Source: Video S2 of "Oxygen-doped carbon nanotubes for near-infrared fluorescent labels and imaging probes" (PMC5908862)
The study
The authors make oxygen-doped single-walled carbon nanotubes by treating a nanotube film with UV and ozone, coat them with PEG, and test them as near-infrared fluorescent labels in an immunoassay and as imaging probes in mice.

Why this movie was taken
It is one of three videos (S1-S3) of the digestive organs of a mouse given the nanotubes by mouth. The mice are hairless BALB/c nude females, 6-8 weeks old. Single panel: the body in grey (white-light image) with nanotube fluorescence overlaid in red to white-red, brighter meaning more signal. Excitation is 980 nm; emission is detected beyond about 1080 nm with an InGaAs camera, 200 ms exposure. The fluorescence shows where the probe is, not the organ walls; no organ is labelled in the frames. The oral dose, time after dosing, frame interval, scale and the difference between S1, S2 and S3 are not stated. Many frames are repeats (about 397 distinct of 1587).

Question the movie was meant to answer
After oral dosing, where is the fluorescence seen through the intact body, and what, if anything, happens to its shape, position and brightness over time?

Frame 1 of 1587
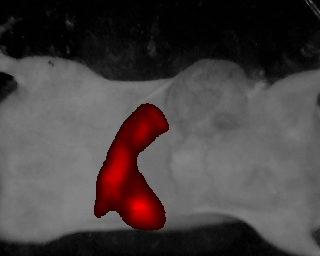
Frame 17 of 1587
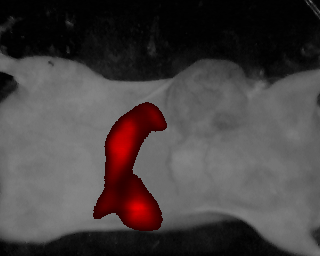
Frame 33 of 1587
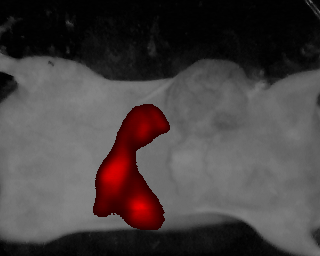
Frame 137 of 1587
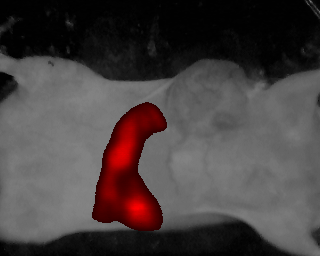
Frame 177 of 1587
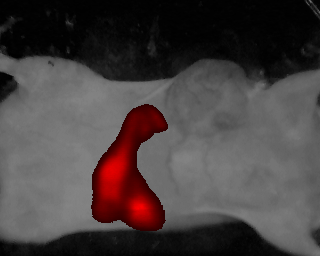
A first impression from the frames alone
The apparent tip-to-branch waves may be an undersampled, normally directed wave; slight slowing would also explain the later shorter period and lost direction. Seen and stated: about 397 distinct views in 1587 frames is one per four frames, so an 11-frame cycle has only about 2.75 views. Inference from sampling arithmetic: the data equally allow a rhythm about 1.75 times faster (period near 6.3 frames) travelling branch to tip. In that case, slowing of the true rhythm toward half the sampling rate would make the apparent period shorter and the direction ambiguous at once. Those are the two changes noted after about frame 900. A small true acceleration of the slower rhythm is the simpler rival. The choice decides whether the gut moves contents away from the tip or performs ordinary gastric antral waves toward it.

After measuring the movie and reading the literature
Gut waves: proposed frame-sampling illusion fails
In one mouse movie the glowing gut waves keep an 11-frame rhythm when read more finely than the first reader assumed, which rules out the proposed illusion (a 6.3-frame wave running the other way); the waves probably are ordinary small-bowel contractions, although this movie alone cannot fully prove their direction.

What could not be done comes first. Native frames of S2 were not available: the decoder keeps every third frame, and reopening the file failed. So one alias, a 4.1-frame wave running branch to tip, cannot be excluded from S2 alone, and an envelope-delay test built to exclude it was inconclusive.

The finding itself made a narrower claim: one distinct view per four frames, so that the 11-frame wave could be a 6.3-frame wave running the other way, perhaps an ordinary antral wave of the stomach. That fails. All 528 of 528 successive pairs three frames apart differ, whereas a four-frame hold would leave 25% identical. The number 397 is 1587 divided by four and probably reflects reading every fourth frame. In the finer decoding a 6.3-frame rhythm should peak at 0.477 cycles per view; no such peak is seen in 3 of 3 epochs, while the 11.1-frame line stands out. Phase advances from tip to branch in 10 of 10 half-overlapping windows to about frame 900. Halving the sampling reverses the apparent direction in 2 of 2 subsets, so the reader's worry is sound in principle.

For direction, the support outside S2 is one loop in S3: sampled every two frames, its 12.4-frame wave runs the same way in 3 of 3 thirds. Its 19-frame component runs oppositely, and in S2 the irregular activity gives mixed lags. S1 at full rate shows neither an 11-frame nor a 4-frame line. I put tip-to-branch at 80%.

For the organ, Figure 3b labels the lower bulb stomach and the arms intestines. S1 shows motion near 0.45 cycles per frame, taken as breathing; if S1 and S2 share a frame interval, the gut rhythm is about a fifth of breathing, too fast for mouse antrum but fitting small bowel. Published mouse intestine contracts at about 37-50 per minute ex vivo. If the tip is the pyloric end, the direction is simply aboral. No cause or mechanism was tested.

The late change is not a whole-arm loss of direction. In 3 of 3 late windows tip and branch ends keep their sign while the period shortens about 5%; only the emptied middle weakens, with a slight reverse slope near noise.

The paper reports contractile activity in words, without period, direction or interval. The proposed illusion is not real; what remains is most likely ordinary small-bowel motility in one animal. The unreleased frame interval and native frames would settle it.

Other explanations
RIVAL 1: 6.3-frame rhythm, branch to tip (the finding). For: arithmetic of a 4-frame step only. Against: predicted peak absent in 3 of 3 epochs, four-frame hold refuted by 528 of 528 pairs, organ labelled intestine. About 2-3%.

RIVAL 2: residual alias of the 3-frame decoding, 4.11 frames branch to tip. For: exactly equivalent in the S2 line; envelope test inconclusive. Against: read at every 4th frame it would appear as a very slow drift, not 11 frames (arithmetic; the reader's stride is inferred); S3 at a 2-frame step has a similar rhythm running the same way; S1 at full rate has no line near 0.243 cycles/frame. About 12%.

RIVAL 3: breathing aliased to 11 frames. For: breathing near 0.45 cycles/frame in S1 does alias in S2 (bulb line near 0.12, wandering). Against: not at 0.090, and breathing should not advance over more than a cycle along the arm. About 3%.

RIVAL 4 (late change): small true acceleration plus emptying of the mid-arm. For: about 5% shorter period, ends keep direction. Favoured, about 80% for the late change.

RIVAL 5 (late change): true retrograde wave in the mid-arm from an origin near s 95-105. For: negative slope in 3 of 3 late windows. Against: amplitude near noise and nearly standing; loop overlap or sloshing content could do it. About 12%.

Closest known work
Nearest: PMC7817771 (passages opened), regular propagating contractions at 36.7 +/- 2.7 cpm within clusters in whole mouse intestine. Same kind of wave; differs in being ex vivo with a known clock.
PMC5908862 (source, opened): same movies; contractile activity in words only.
PMC4740389 (passages opened): murine slow waves 50 to 40/min, commonly aboral, with dislocations at frequency steps.
PMC7494877 (passages opened): amplitude and frequency modulation at frequency steps; perhaps relevant to S2's extra lines near 28 and 18 frames, not tested.
PMC2254420 (passages opened): a duodenal contraction read as retrograde re-read as aboral; similar caution, different cause (contraction sequence, not undersampling).
PMC13000113 (passages opened): NIR-II video of mouse intestinal peristalsis after oral probe; different probe, faster imaging.
Left as new: nothing biological; only a period in frames and a correction of the sampling argument for this movie.

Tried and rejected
- Repeated-frame test: two- and four-frame holds rejected, three-frame hold not excluded.
- Peak at 6.3 frames in the S2 arm: absent. Control: a 6.28-frame line is detectable in S3, where it is sideways motion of the stomach edges.
- Reopening S2 to get other frames: refused.
- Envelope-delay test of direction: inconclusive.
- Line-removed correlation: positive lags, but confounded by rival peaks at -6 views and by an opposite-phase component near 18 frames; weak support only.
- Trough tracking: 76 forward and 7 backward of 100, but search range biased forward, not used.
- 11-frame rhythm in S1: hinted in centroids, not upheld pixelwise.
- S3's 19-frame component runs opposite to its 12.4- and 37-frame ones, unexplained.
- Grey body image as a clock: 11.2- and 27.7-frame traces only, tiny, unused.

